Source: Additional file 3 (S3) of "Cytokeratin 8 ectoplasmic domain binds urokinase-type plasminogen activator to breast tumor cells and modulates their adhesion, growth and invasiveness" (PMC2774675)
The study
The authors use a mouse monoclonal antibody (anti-CK MAb) that recognises an epitope on the part of cytokeratin 8 exposed outside the cell. They test whether it affects plasminogen activation, adhesion, invasion and growth of human breast tumor cell lines.

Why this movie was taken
It belongs to the cell adhesion experiments. MCF-10A neoT cells (human breast epithelial line transformed with the c-Ha-ras oncogene) are filmed on fibronectin in the presence of anti-CK MAb; a companion movie (Additional file 2) shows cells without the antibody. In the adhesion assay, harvested cells were resuspended in serum-free medium with 1 µM antibody and put in fibronectin-coated wells. Single panel, greyscale transmitted light (the methods give differential interference contrast on an inverted microscope, presumably used here too); no fluorescent marker. Scale bar 100 µm. About 500 frames; frame interval and total duration are not stated, and no clock is printed.

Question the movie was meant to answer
How do the cells behave on fibronectin over time when the antibody is present, in attachment, shape and grouping?

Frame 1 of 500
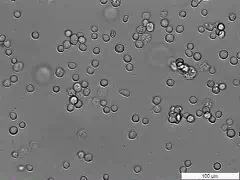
These Ras-transformed breast epithelial cells have just settled onto fibronectin and have barely begun to attach. Nearly all are still smooth spheres about 12 to 17 µm across, the shape that cortical actomyosin tension gives a detached cell. From other work, such cells bind fibronectin through integrins such as α5β1. Clustered integrins recruit talin and signal through FAK and Src, and Rac- and Arp2/3-driven actin then pushes out lamellipodia that flatten the cell, while cadherins can join neighbours.

Cytokeratin 8 is normally an intracellular filament protein, but part of it is exposed on these cells and can bind plasminogen, favouring its conversion to plasmin, which cleaves fibronectin and other matrix proteins. The antibody covers that exposed region, so the experiment asks whether occupying it alters attachment, spreading and grouping.

Many cells sit singly or touch in pairs and short chains while keeping round outlines, so these look like contacts made on settling rather than mature junctions. A few compact piles are probably incompletely dissociated clumps. Several faint, granular, broader cells may be early spreaders, but could equally be damaged cells; whether they extend lamellipodia will decide. Blurred discs are probably cells still above the substrate. One frame cannot reveal any antibody effect.

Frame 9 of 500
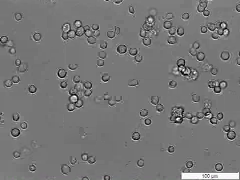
Cells gather before they spread, and most of this gathering looks like passive carriage: nearly all remain round and none shows a clear lamellipodium. Many singles hold their places once the shared shift of the whole field is discounted, so at least some probably have a first integrin hold on fibronectin. Others are still loosely held: about a dozen cells across the middle and upper field all move the same way, upward and mostly to the right, by roughly 11–21 µm. In the upper centre, one pair swings about a cell diameter toward a large neighbour, two cells join the edge of the upper-left cluster, and a single and a pair draw into a short chain.

A direction shared by scattered round cells favours a slow current over crawling, though fine filopodia would escape this resolution. A current can also carry two cells together, so pairs that move as units need not adhere yet; cadherins may secure such encounters later. Out-of-focus cells have left, and a large round one has appeared near the bottom, so settling continues.

The faint granular cells have faded or fragmented rather than spread, making damage more likely, although compression also erases low-contrast detail. The grouping cannot yet be attributed to the antibody.

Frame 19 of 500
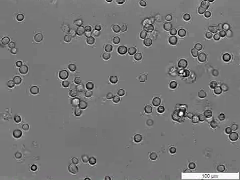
The population is separating into anchored cells and cells still carried along the fibronectin. Many singles stay put relative to the field, consistent with an early integrin hold. Meanwhile several scattered cells keep travelling toward the upper right while remaining round: a lone one near the bottom and one above the central chain each cover 22–24 µm, more than a cell diameter. Their continued shared direction, without visible lamellipodia, again favours slow fluid drift over crawling.

Drift also creates encounters. A large cell near the lower left comes to rest against a smaller neighbour, and a single closes on a pair beside the lower pile. Cadherins may then secure such contacts, but partners keep round outlines, so no mature junction is evident.

Some cells on clump edges become pale, including a large one in the upper-left cluster; lysis or a focus change could explain this. Spreading has not begun, and any antibody contribution remains undecided.

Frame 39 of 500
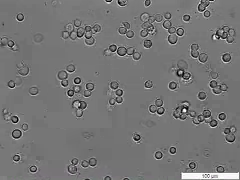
Grouping now looks more active than passive carriage. Several round cells close on neighbours in different directions: one single rises to a pair above the central chain, another descends onto the trio below it, and two cells tighten a trio left of the lower pile. Nearby anchored singles barely move, so a common current, which I favoured earlier, no longer explains most encounters. Unresolved filopodia or small protrusions probably find neighbours, with cadherins holding the contacts and cortical tension drawing them closer. The upper-right cluster also compacts.

Other cells lose contrast without leaving their places. A large cell above the refractile pair pales abruptly to a faint outline that keeps its position, and an upper-left single later does likewise. Neither gains a lamellipodium or much area, so spreading is not shown; a change of height or focus and injury are both possible. A lower-central single acquires a granular, irregular rim, suggesting blebbing.

Fibronectin spreading remains absent; without the control, no delay can be assigned to the antibody.

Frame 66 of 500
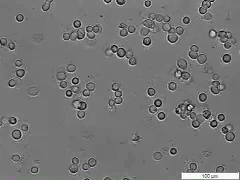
Cell contacts prove reversible over this interval, and a few cells begin to deform actively. The trio beside the lower pile opens as one member moves off, while a single from above descends to within about half a cell of the others but does not touch them. A bright cell leaves the upper-right cluster's edge, and the short chain beside the lower pile also loosens. Cadherin links, if formed, are probably still too weak to hold against cell movement and cortical tension.

The large pale cell above the refractile pair regains a crisp outline, becomes oval and pointed, then partly rounds again, so a changed height or focus probably made it pale. A left-hand cell also becomes briefly angular, and one in the upper-centre cluster lengthens and stays wedge-shaped. These suggest early actin-driven protrusion or traction, though not broad spreading.

The lower-central single turns ragged late in the interval, its dark body surrounded by small granular lobes. Vigorous blebbing fits this; it can precede death but is also common in rounded, weakly attached cells. The antibody's contribution to weak cohesion remains unknown without the control.

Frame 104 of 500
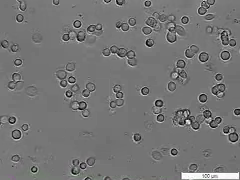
Cell shape is now changing more persistently, though most of the population stays round. A cell beside the large round one in the upper-centre cluster lengthens into a pale oval and remains so, while one below the top-right group narrows into a pointed spindle, then becomes a blunter oval. Adhesion-dependent actin protrusion is probably starting to outweigh cortical tension, but no broad lamellipodia are resolved.

Contacts range from durable to brief. The five-cell central chain holds together, whereas the large cell right of centre leaves its pair. At the right, a trio compacts as one cell appears to ride over its partners, then reopens, suggesting cell-cell adhesion and cortical tension compete without settling into a stable junction.

The lower-central single, still ragged for much of the interval, ends with a smooth, round outline, so its blebbing was reversible rather than a sign of death. A granular fringe around the refractile pair could be blebs, ruffles or debris. None of this isolates an antibody effect.

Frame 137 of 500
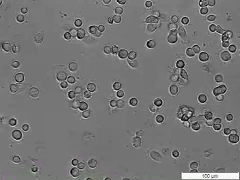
Cell-cell cohesion is now gaining locally over detachment, while fibronectin spreading remains limited. In the right-hand trio, two cells press into one elongated doublet, and the refractile pile pulls in its fringe to form a tighter, rounder mass. Cadherin contacts backed by actomyosin tension are a probable cause, although overlap in height could mimic compaction.

Recruitment continues: a round single right of centre moves steadily about 25–30 µm toward the neighbouring cell group while others nearby stay put, and a trio near the top shifts and rearranges but stays together. Bleb-driven or weakly adhesive crawling is plausible, though neither protrusions nor traction are resolved.

Beside the upper-right clump, one cell lengthens toward a single, whereas the earlier spindle nearby rounds up. The cell ending the central chain tapers and a pale one under the upper-left cluster flattens, so spreading has started in a few grouped cells.

The lower-central single blebs again, mainly on one side, and pushes out into a pale granular oval with a small round body still attached, its outline growing from about 340 to 540 µm². Repeated blebbing with flattening could do this; injury remains possible. No antibody effect can be isolated.

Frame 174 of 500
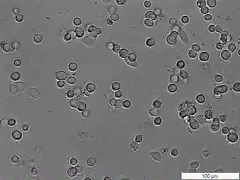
Fibronectin spreading is extending in a small minority, often within groups. The cell at the lower end of the central chain, already tapered, draws out into a long, low-contrast tail. The pale, thin cell beneath the upper-left trio broadens, and the oval in the upper-centre cluster lengthens into a pointed spindle. The isolated oval near the bottom also becomes wedge-shaped and is still so at the end of the interval. Integrin-supported actin protrusion probably now outweighs cortical tension in these cells. A pale single at upper left regains a crisp round outline, so flattening may still reverse, though a focus change could look similar.

Grouping continues alongside: the single beside the lower-middle pair moves over and remains in contact, while two stacked cells right of the refractile pile press into an elongated doublet. The right-hand doublet persists, suggesting cohesion is strengthening locally.

The lower-central cell now has two lobes that stay joined: the granular oval shrinks as the small round body grows and sharpens. One cell shifting its contents between a large bleb and its main body explains this better than two cells, one of them injured, though the movie cannot exclude the latter. Most cells remain round, but an antibody effect cannot be assigned.

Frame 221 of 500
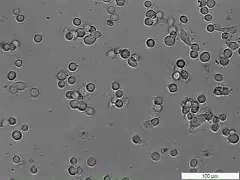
Spreading on fibronectin is proving largely provisional: three early spreaders round up again. The tapered cell ending the central chain, the thin cell under the upper-left trio and the isolated wedge near the bottom all regain rounded outlines. Cortical tension probably retracts protrusions whose integrin adhesions have not matured.

Where flattening holds, it involves neighbours. The upper-centre spindle stays flat and its tip reaches the pair below, while cells beneath the refractile pile flatten into an adjoining angular patch. At upper right, one cell extends a long, thin process.

Cells also travel without spreading. A round cell from the right edge crosses about 50 µm past stationary neighbours to join the pair above, favouring bleb-based or weakly adhesive crawling over drift. The right-hand doublet looks less fused, so its cohesion remains labile. At lower centre, the granular lobe shrinks into its round partner and leaves one smooth cell about the size of the original, so retraction of a large bleb is the likeliest explanation. An antibody effect still cannot be isolated.

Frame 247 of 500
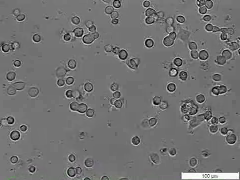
Spreading and cell-cell cohesion now seem mechanically linked. The upper-centre spindle, already flat, broadens into a very thin polygon and withdraws the tip that reached the pair below. As it does so, the upper cell of that pair is drawn into a point facing it, suggesting that traction passed through the contact before the tip let go. Its partner also closes against the large round neighbour. The polygonal cell probably has adhesions on several sides, making it the most convincing fibronectin spreader so far.

Grouped cells meanwhile compact: the refractile pile closes its gaps into a rounder mass, and the two cells ending the central chain overlap into one tapered body, consistent with cadherin contact plus actomyosin tension. The angular patch beneath the pile stays flat.

The isolated cell near the bottom lengthens again, so its rounding was not final; repeated shape change suggests protrusion continues without stable adhesion. Most cells remain round, and without the control this cannot be credited to the antibody.

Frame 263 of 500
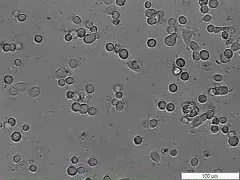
Spreading cells are using their neighbours as well as fibronectin, and their contacts stay dynamic. The thin polygonal cell at upper centre re-extends toward the pair below and becomes a tapered triangle, while that pair's upper cell remains drawn out toward it. The earlier tip withdrawal was therefore only a temporary release. Renewed actin protrusion followed by contractile tension probably explains this cycle.

Elsewhere, flat cells spread under rounded ones: the lower member of the right-hand pair thins into a pale crescent beneath its partner, and the body ending the central chain resolves into a round cell over a flattened, tapered one. Spreading still reverses, as the angular patch beneath the refractile pile narrows into a thicker band along its neighbour, and a pale cell left of the pile rounds up crisply.

The right-hand doublet presses into a smooth capsule. A granular, spoke-like fringe around the central quartet could be blebs, thin protrusions or debris. Most singles remain round; antibody causation remains unresolved.

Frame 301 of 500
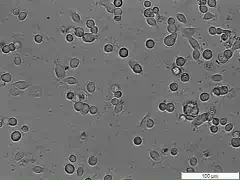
Spreading on fibronectin is now recruiting more cells, including isolated ones, which weakens my earlier view that lasting flattening depends on neighbours. Singles at upper left and lower left lengthen or flatten into pale ovals, a round cell at upper right becomes triangular, and a thin, pointed cell emerges beside the round one at lower centre. Integrin adhesions are probably maturing enough to hold actin protrusions against cortical tension.

In the left-hand trio, the large cell draws out into a tapered teardrop and its neighbour into a two-ended spindle, both progressively and without reversal. The triangular cell at upper centre widens at its far edge while the cell below stretches into a long spindle toward it, supporting traction through a maintained contact.

Cohesion remains labile: the right-hand doublet alternates between overlapping discs and a smooth capsule. The granular body linking the upper-central chain disappears late, leaving its partners separate, so it was probably debris or an injured cell. Many cells stay round, and the antibody's role remains unresolved.

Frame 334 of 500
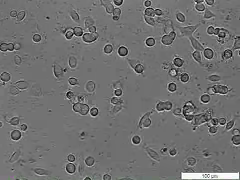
Fibronectin spreading is now holding in more cells, single and grouped. The oval near the bottom draws steadily into a two-pointed spindle, two pale lower-left cells lengthen likewise, and a rounded cell at the lower right becomes a spindle. Bipolar shapes suggest integrin adhesions anchoring both ends against contractile tension.

The thin cell at lower centre lengthens into a crescent around its round neighbour, its tip reaching toward the pair above. The upper-centre polygon sharpens its corners, and the spindle below widens until it meets the large round cell, so spreading itself now creates contacts. That pair left of the refractile pile also presses together.

Reversal continues: the two-ended spindle in the left-hand trio shortens and rounds early, so its spreading was not as secure as I suggested. At the right, a granular cell narrows against its round neighbour and can no longer be told apart; overlap, shrinkage or engulfment are all possible. Many cells remain round, and no antibody effect can be isolated.

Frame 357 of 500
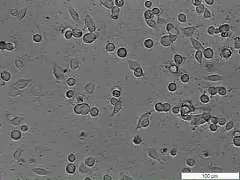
Some spreading cells are settling into polarised shapes while contacts between round cells keep loosening. The right-hand oval stretches from about 21 to 33 µm into a two-pointed spindle, two pale cells at the left become broader and more angular, and the pale cell in the upper-left cluster tapers along its round neighbour. Integrin adhesions at opposing ends probably resist contractile tension, favouring elongation. Of the two lower-left spindles, one keeps both points while the other shortens. The lowest cell of the small central group also resolves from a pale patch into a sharp spindle.

The right-hand capsule opens stepwise into two round cells that still touch. That weakens fusion or a stable epithelial junction as explanations for its earlier outline; labile adhesion with changing overlap fits better. At upper centre, a round cell emerges beside a pale disc where a thin cell lay, through rounding or a change in overlap.

Spreading still reverses: the triangular upper-right cell shrinks to a compact oval. Late on, an isolated lower-central cell turns dark with a knobbly rim, suggesting blebbing, though earlier reversals make death only one possibility. The antibody's contribution remains unresolved.

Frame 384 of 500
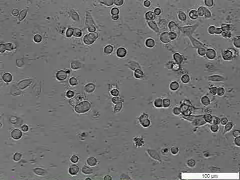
Contractile rounding now overtakes spreading in several cells, while others hold. The crescent at lower centre loses its trailing end within a few frames, then withdraws its leading tip over about ten, leaving a compact body against its round neighbour. The left-hand teardrop holds its taper longer, then rounds late; the pointed cell below the upper-centre spindle becomes a ball, and one lower-left spindle shortens to a small round cell. Cortical tension is probably pulling in edges whose integrin adhesions are weak or being released.

Some adhesions hold: the upper-centre polygon and spindle and the right-hand bipolar cell stay stretched, and a flat cell beneath the refractile pile sends a thin taper leftward.

Injury is also becoming clearer. The single beside the lower-left doublet pales, then breaks into faint granules, which favours lysis. The dark lower-central cell keeps its blebs and becomes a lobed rosette, and one cell of the former right-hand capsule turns knobbly and shrinks, so apoptosis is likely in both. Serum deprivation, imaging stress or antibody could contribute; this movie cannot separate them.

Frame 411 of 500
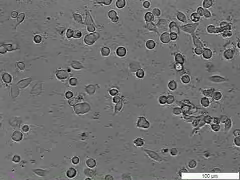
Spreading and rounding still coexist from cell to cell, rather than contraction winning across the population. The isolated lower-central spindle sharpens its leading point, a round cell left of centre draws into a pointed oval, and the pale lower-left cells flatten further. Integrin adhesions probably hold these edges. In contrast, the spindle in the central pair becomes angular and then a pale disc beside its round partner, and the flat cell beneath the refractile pile narrows into irregular strands, so the hold I described there has failed.

The upper-centre polygon stays wide while the spindle below it shortens and thickens, still connected, consistent with contraction along a shared contact. The doublet above the rosette closes into one angular outline, through compaction or overlap.

The knobbly cell of the former capsule loosens into an irregular granular mass, strengthening the case for death. The rosette, however, becomes compact and smoother, so apoptosis there is less certain. Antibody causation remains unresolved.

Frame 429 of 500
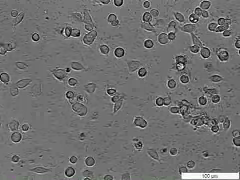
Integrin-supported spreading is still spreading to new cells while established spindles contract, so turnover continues in both directions. The round cell beside the small dark body at left draws out a persistent point, a single to its left lengthens into a tapered oval, and the bottom-left spindle extends both ends. The pale disc of the central pair broadens into a thin polygon, so its pallor was probably flattening, not rounding.

Conversely, the isolated lower-central spindle loses its long leading point early, the right-hand bipolar cell shortens, and the upper-centre polygon narrows late while keeping its thin link to the spindle below. Contractility probably outweighs adhesion at these edges. Strands beneath the refractile pile also gather into a compact mass.

Contacts remain labile: the cell below the bright central cell touches it, then separates, and the angular doublet relaxes into overlapping ovals. The rosette breaks into shrunken granular lobes, making death likelier than I last suggested. Antibody causation remains unresolved.

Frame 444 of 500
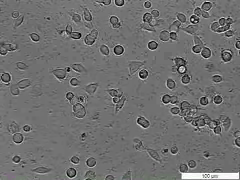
Adhesion-supported protrusion and contractile retraction still run side by side, often in adjoining cells. The thin cell of the central pair sharpens into a broad triangle beside its still-round partner, the upper cell of the trio just below it flattens from round to pointed, and the cell ending the right-hand pile fans out. Corners held apart suggest integrin adhesions at several sites bearing contractile load. Meanwhile, the right-hand bipolar cell shortens to an oval, and two thin cells in the upper-left cluster round up, one leaving a fine tail, probably a retraction fibre. The upper-centre polygon keeps its link to the spindle until late, when their thin neck shortens.

Death is clearer in two places: the granular mass above the two round right-hand cells fades stepwise to a faint smear, and the rosette loses contrast, leaving pale lobes. The neighbouring spindle's point now reaches these remnants, by renewed protrusion or entanglement. The antibody's contribution remains unresolved without the control.

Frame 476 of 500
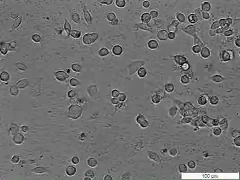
Protrusion and contraction are still trading places within individual cells, so few shapes have become permanent. One of the two thin cells I saw rounding at upper left draws out again into a pointed spindle while the other stays oval, and a round cell in the cluster beside them sharpens to a point. The right-hand bipolar cell likewise regains both points. Their adhesions probably weaken or slide under tension while actin protrusion can still restart. Conversely, the left-hand teardrop and its spindle-like neighbour round late, and the trio below the central pair rounds early while its spindle shrinks into granular strands, either retraction remnants or injury.

Traction persists at upper centre: the polygon and spindle stay linked, their neck lengthening into thin strands toward the pair below. The central triangle also stays broad and very flat against its round partner.

The rosette fades to a granular smear, strengthening the case for death, and the neighbouring spindle loses its point there and shortens. At right of centre, a round cell's partner becomes pale and irregular, through flattening or injury. An antibody effect still cannot be isolated.

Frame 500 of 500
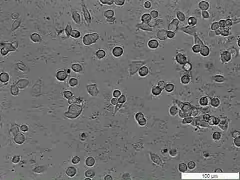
Protrusion and retraction persist to the end. Right of centre, the pale, irregular cell stretches between two round neighbours, which draw closer together, then rounds into a small, crisp cell touching both. Traction through labile contacts is plausible, and the recovery makes the injury I considered less likely. The granular strands below the central trio likewise re-form a pointed spindle, so they were probably retraction remnants.

The large cell at left of centre pushes out a curved, pointed edge and keeps it, and a nearby pale cell becomes angular, consistent with actin protrusion held by integrin adhesions. Conversely, the cell beside the small dark body loses its point, and the right-hand bipolar and bottom-left spindles shorten. The refractile pile briefly extends a thin process, then withdraws it.

By the end, small, changeable groups and many round cells coexist with a spread minority. At the same frame number, the antibody-free companion field still holds round cells and dense clumps with no comparable spindles or polygons. So nothing here suggests that the antibody limits spreading, although one unmatched field each cannot establish a cause.

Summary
Ras-transformed breast epithelial cells settle on fibronectin, and their attachment and shape probably reflect a balance between integrin adhesion, protrusive actin and contractile cortical tension. Cell-cell adhesion, presumably cadherin-based, competes with these forces. None of these molecules is labelled here.

At frame 1 nearly all cells are spheres, single or loosely touching. To frame 19 many hold their places while about a dozen loose cells drift together toward the upper right; by frame 39 cells close on neighbours in differing directions. Through frame 104 most stay round, although a few elongate. A minority flattens from about frames 126–174, but several of these cells round up by frame 221. Spreading involves more cells from about frame 301, giving spindles and a thin upper-centre polygon linked to its neighbours. Extension and retraction then alternate to frame 500. Contacts form, compact and reopen throughout. One cell near the lower centre blebs and recovers twice before frame 200, then blebs again and fragments between frames 357 and 476. The final field mixes round cells, changeable groups and a spread minority.

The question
With antibody present, many cells hold position early (frames 9–39), suggesting attachment, but no wash tests its strength. Rounded shape persists in most cells at frames 104 and 263. Spreading is late, limited and often reversible: roughly a dozen or more cells are spindles, polygons or otherwise pointed at frames 384 and 500, beside many round ones. Grouping is modest, as pairs, chains and small clusters that exchange members and often reopen (frames 66, 137, 357). No broad, cohesive sheet forms.

The antibody-free companion spreads less at matching frame numbers. Its cells remain round to the end, apart from a few oblong bodies, and many sit in dense clumps. These fields therefore do not show the antibody slowing spreading; if anything, pointed cells are commoner with it. Clumps were already larger in the companion at frame 1, so grouping cannot be compared fairly. Density, optics and field differ, timing is unstated, and there is one movie of each, so cause is not established. Externalised cytokeratin 8, with its plasminogen and urokinase partners, has been proposed to modulate adhesion [PMC6266717]; less plasmin cutting of fibronectin or its adhesions is one possible link, but a guess here.

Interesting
1. The upper-centre polygon and its neighbours lengthen, release and reconnect (frames 184–500). Traction may pass through cell-cell contacts while fibronectin anchors the cells. I am moderately sure. Traction-force microscopy with labelled E-cadherin and vinculin, plus cadherin blockade or laser cutting of the link, would test it.

2. One round cell crosses about 50 µm past stationary neighbours before frame 221 without visible spreading. It may crawl by blebs or weak adhesion, although local flow or unresolved protrusions remain possible. I am not very sure. High-resolution actin imaging with tracer beads, then blebbistatin or Arp2/3 inhibition, would separate these.

3. The lower-central cell pushes out a large granular lobe and takes it back (frames 108–198), nearly doubling its outline, then restoring it to near its starting size. Later it becomes a lobed rosette (frame 384) and granular remnants by frame 476, probably dying by apoptosis. I am fairly sure it dies, but less sure how. Blebbing alone therefore does not predict death here. Serum deprivation, weak adhesion, light exposure or antibody could contribute. Caspase-3/7 and propidium iodide imaging, with isotype-antibody and unilluminated controls, would test this.

